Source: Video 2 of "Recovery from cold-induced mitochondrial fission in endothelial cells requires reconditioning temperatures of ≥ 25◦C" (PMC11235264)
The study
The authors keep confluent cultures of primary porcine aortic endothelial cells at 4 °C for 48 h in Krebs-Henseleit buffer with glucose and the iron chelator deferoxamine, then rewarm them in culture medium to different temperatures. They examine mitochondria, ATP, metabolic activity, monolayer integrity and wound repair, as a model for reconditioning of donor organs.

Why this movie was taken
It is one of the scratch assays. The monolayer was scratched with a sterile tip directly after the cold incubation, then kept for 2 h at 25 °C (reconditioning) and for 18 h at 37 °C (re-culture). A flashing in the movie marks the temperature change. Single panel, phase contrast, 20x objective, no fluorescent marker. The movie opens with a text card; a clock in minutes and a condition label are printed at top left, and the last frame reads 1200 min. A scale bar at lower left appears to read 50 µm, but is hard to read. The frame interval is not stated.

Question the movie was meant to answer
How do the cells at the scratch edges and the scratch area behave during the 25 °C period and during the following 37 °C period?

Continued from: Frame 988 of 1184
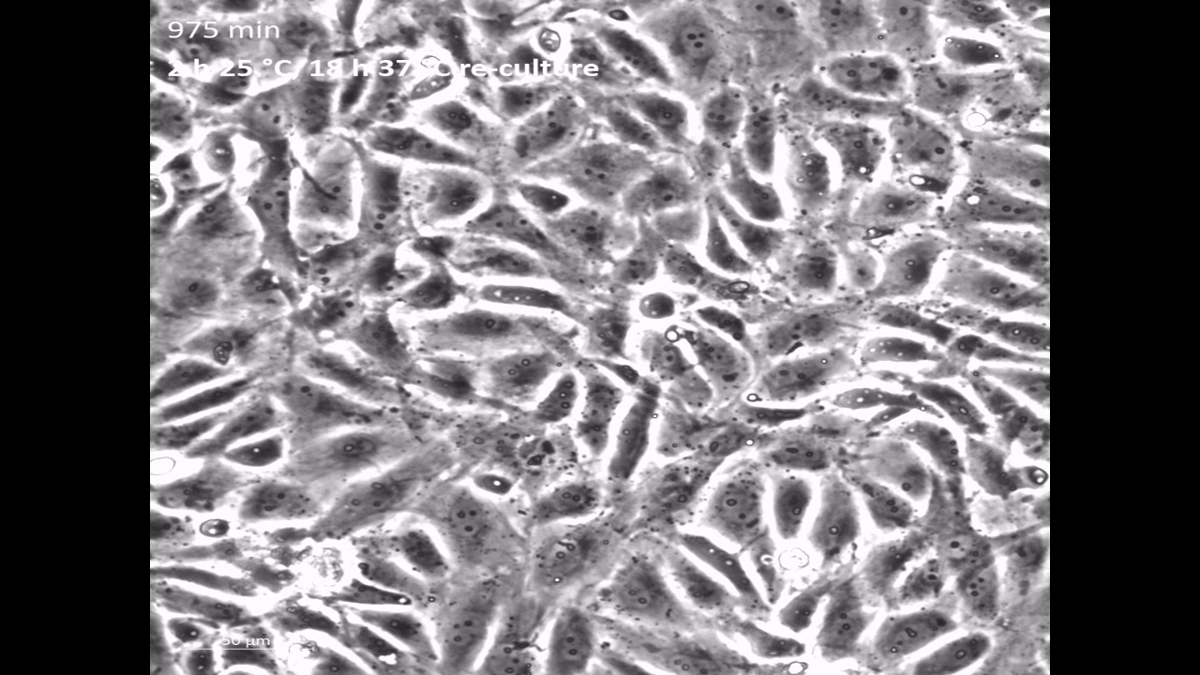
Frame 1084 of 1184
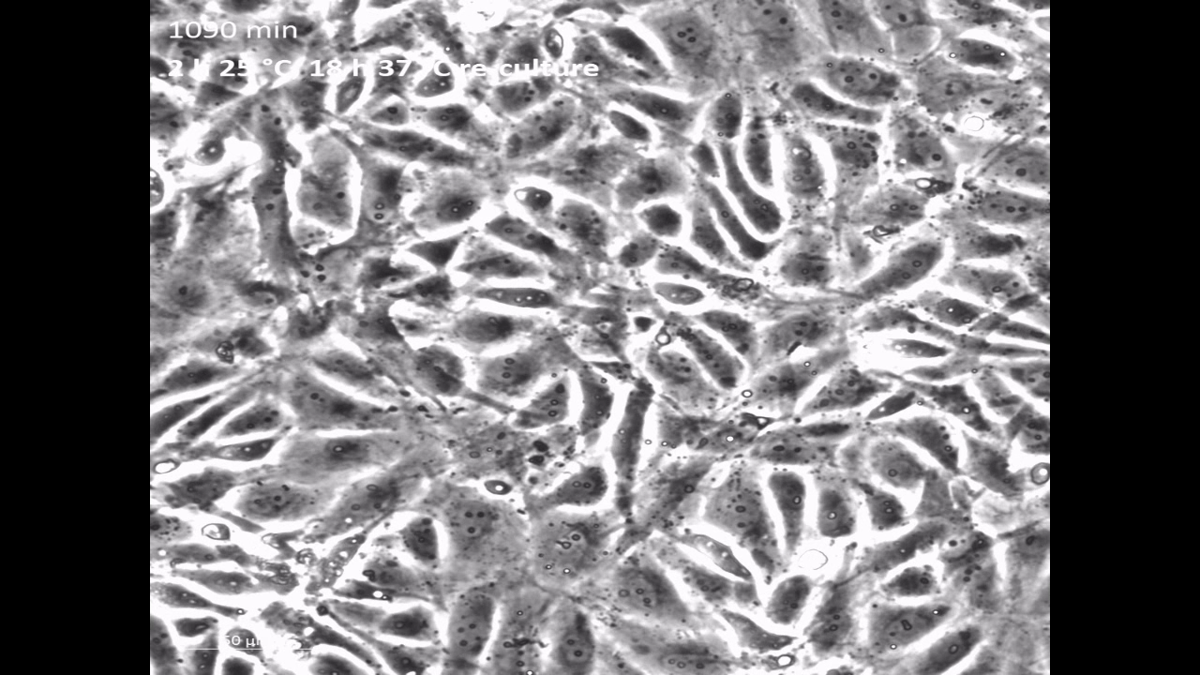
The endothelium stays closed while more compromised cells resolve and survivors keep pulling into new shapes. The strongly rounded cell near the seam stays round until about 1010 min, far longer than typical metaphase, then shrinks by 1030 min, breaks into dark pieces by 1055 min and leaves a small dark remnant by 1090 min. A small oval body appears beside it from about 1005-1010 min and spreads, but I see no chromosome separation while the first cell is still round. Death with a neighbour filling in is therefore likelier than mitosis.

Another cell, across the seam, probably does divide: its nucleus breaks into clumps from about 1040 min, and by 1075-1080 min two bodies lie apart, though one is cut by the field's edge. Division and loss therefore continue side by side.

Behind the seam, the bright rounded mass breaks up by about 1055 min, and its granules spread among slender neighbours, consistent with clearance or dispersal rather than whole-cell extrusion.

Wedge-shaped cells remain arranged radially around another bright sphere, some narrowing toward it, as neighbours often do around an extruding or dead cell. The long dark cell nearby stretches further and thins. Tension therefore stays uneven, yet the sheet does not tear.

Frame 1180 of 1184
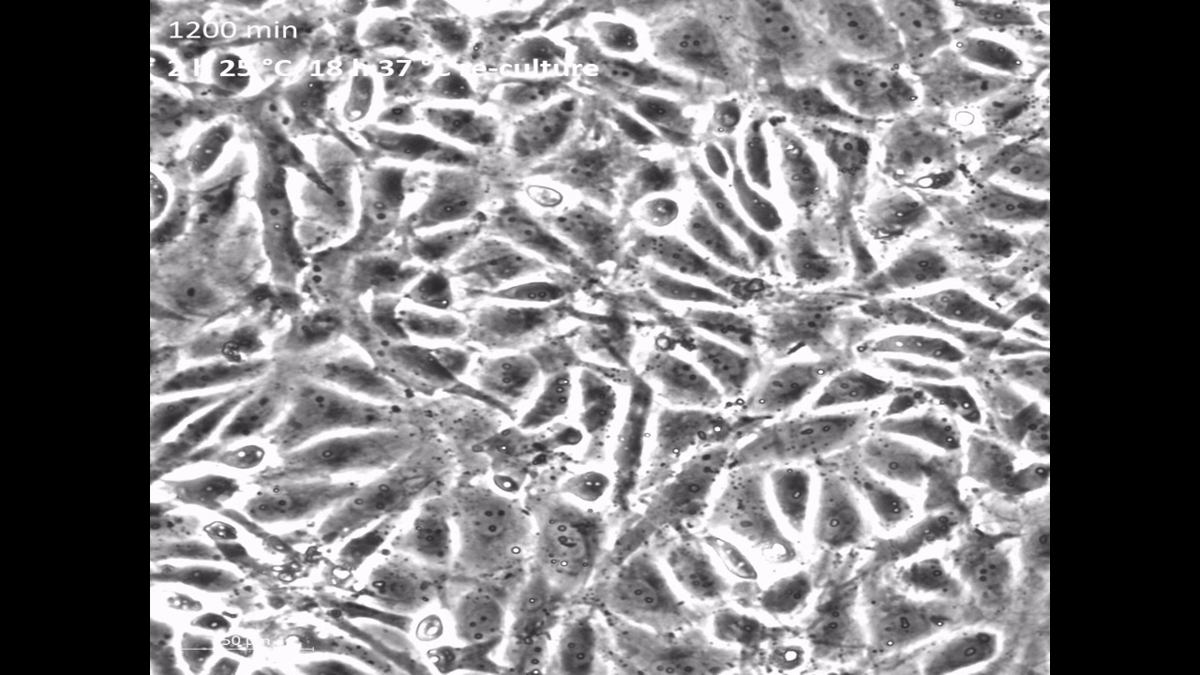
The endothelium ends the recording closed but still remodelling. No gap reopens by 1200 min, and survivors continue to occupy ground beside failing cells. Two neighbouring cells below the former seam lengthen and broaden into long, oblique bodies, probably by traction along existing contacts. The vacuolated spindle beyond the seam widens again and its halo narrows, as does a contracted cell far behind the opposite side, so contraction is not always a path to death.

Others decline: one cell, already compact at 1090 min, ends as a bright, vacuolated oval, and a compact neighbour, rounded by 1090 min, gains bright inclusions and stays round without visible chromosome separation. Failure is likelier than mitosis in both, though their fate is unresolved.

Overall, 25 °C restored cell shape and early protrusion, while most closure followed at 37 °C, mainly by crawling. Cells near the wound finished division only at 37 °C, and most further divisions came after closure, so they helped to maintain the sheet rather than to close it. Many cells remain elongated rather than cobblestone, so coverage has recovered before normal architecture. Without a continuous 37 °C or unstored control, this movie cannot separate temperature from elapsed time or cold injury.

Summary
Endothelium repairs a gap by spreading actin-driven lamellipodia over free substrate, gripping it with new adhesions, pulling cell bodies forward and stopping at contact with the opposite front. After 48 h at 4 °C these cells lack microtubules and hold about a third of their normal ATP; both recover within 1 h at 37 °C (PMC8802553). Here contracted cells began flattening within 10 min at 25 °C and kept relaxing, while the wound did not narrow. Small fringes appeared from about 45-60 min and one was a flat sheet by 110-115 min, still at 25 °C. After the switch to 37 °C at 120 min, two cells near the edge divided (170-190 min) and broad lamellae lined much of the front by 235 min. Cell bodies followed, the fronts met by 375 min, and the last pockets filled by about 565-575 min. The ragged pocket margins favour crawling over a purse string. Until 1200 min the sheet stayed closed through turnover: some cells failed and vanished, others divided. Many cells remained elongated, so coverage returned before cobblestone architecture.

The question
The movie answers the descriptive question clearly, but the causal one only partly. During 25 °C (frames 151-261), the cells at both edges recovered shape and a few extended small lamellae, but the scratch stayed open; at 150 min it was still a wide lane (frame 286). At 37 °C, broad protrusion (frame 352), cell-body advance (frame 418), bridging (frame 472) and splitting into pockets (frame 592) led to complete closure (frame 658), which held to the end (frame 1180). With drift removed, bare lane filled about 41% of the area common to most frames until 145 min, 32% at 235 min, 21% at 305 min and 12% at 375 min. In the companion movie, rewarmed at 37 °C throughout, the lane starts to narrow at about 60-75 min and halves by roughly 230 min, against about 305 min here. Narrowing thus begins about 1 to 1¾ h after reaching 37 °C in both, which suggests that 25 °C delays rather than blocks repair. These are single fields with different edge damage and no unstored control, so they cannot show whether reconditioning helped.

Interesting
First, the two cells that divided near the wound were already rounded at 0 min, without nucleoli and with bright chromosome-like specks. They did not divide in 2 h at 25 °C but did within 50-70 min at 37 °C; two similar cells in the companion movie divided about 50-65 min after direct rewarming. I am confident of the divisions and fairly confident of the arrest. Cold probably held them in mitosis by removing the spindle, and 25 °C may not let it satisfy the checkpoint. Tubulin and phospho-histone H3 imaging, before storage and through rewarming, would test this.

Second, at least five further divisions (345-355, 610-620, 620-635, 750-765 and 785-800 min) and two probable ones (725 and 1075-1080 min) followed, most after closure and several from flat or elongated cells. This suggests that the surviving cells regain a working cell cycle hours after rewarming. One field cannot give a rate; FUCCI reporters or an EdU pulse, compared with unscratched and unstored monolayers, would.

Third, cells kept failing hours after closure, and elongated, radially arranged cells persisted at 1200 min, some around failing neighbours. This could reflect delayed cold injury, tip damage or ordinary turnover, with uneven tension and immature junctions. I am fairly sure of several losses, but not of their cause. Caspase-3/7 and propidium iodide imaging, with VE-cadherin staining and permeability measurements over several days, would separate these.

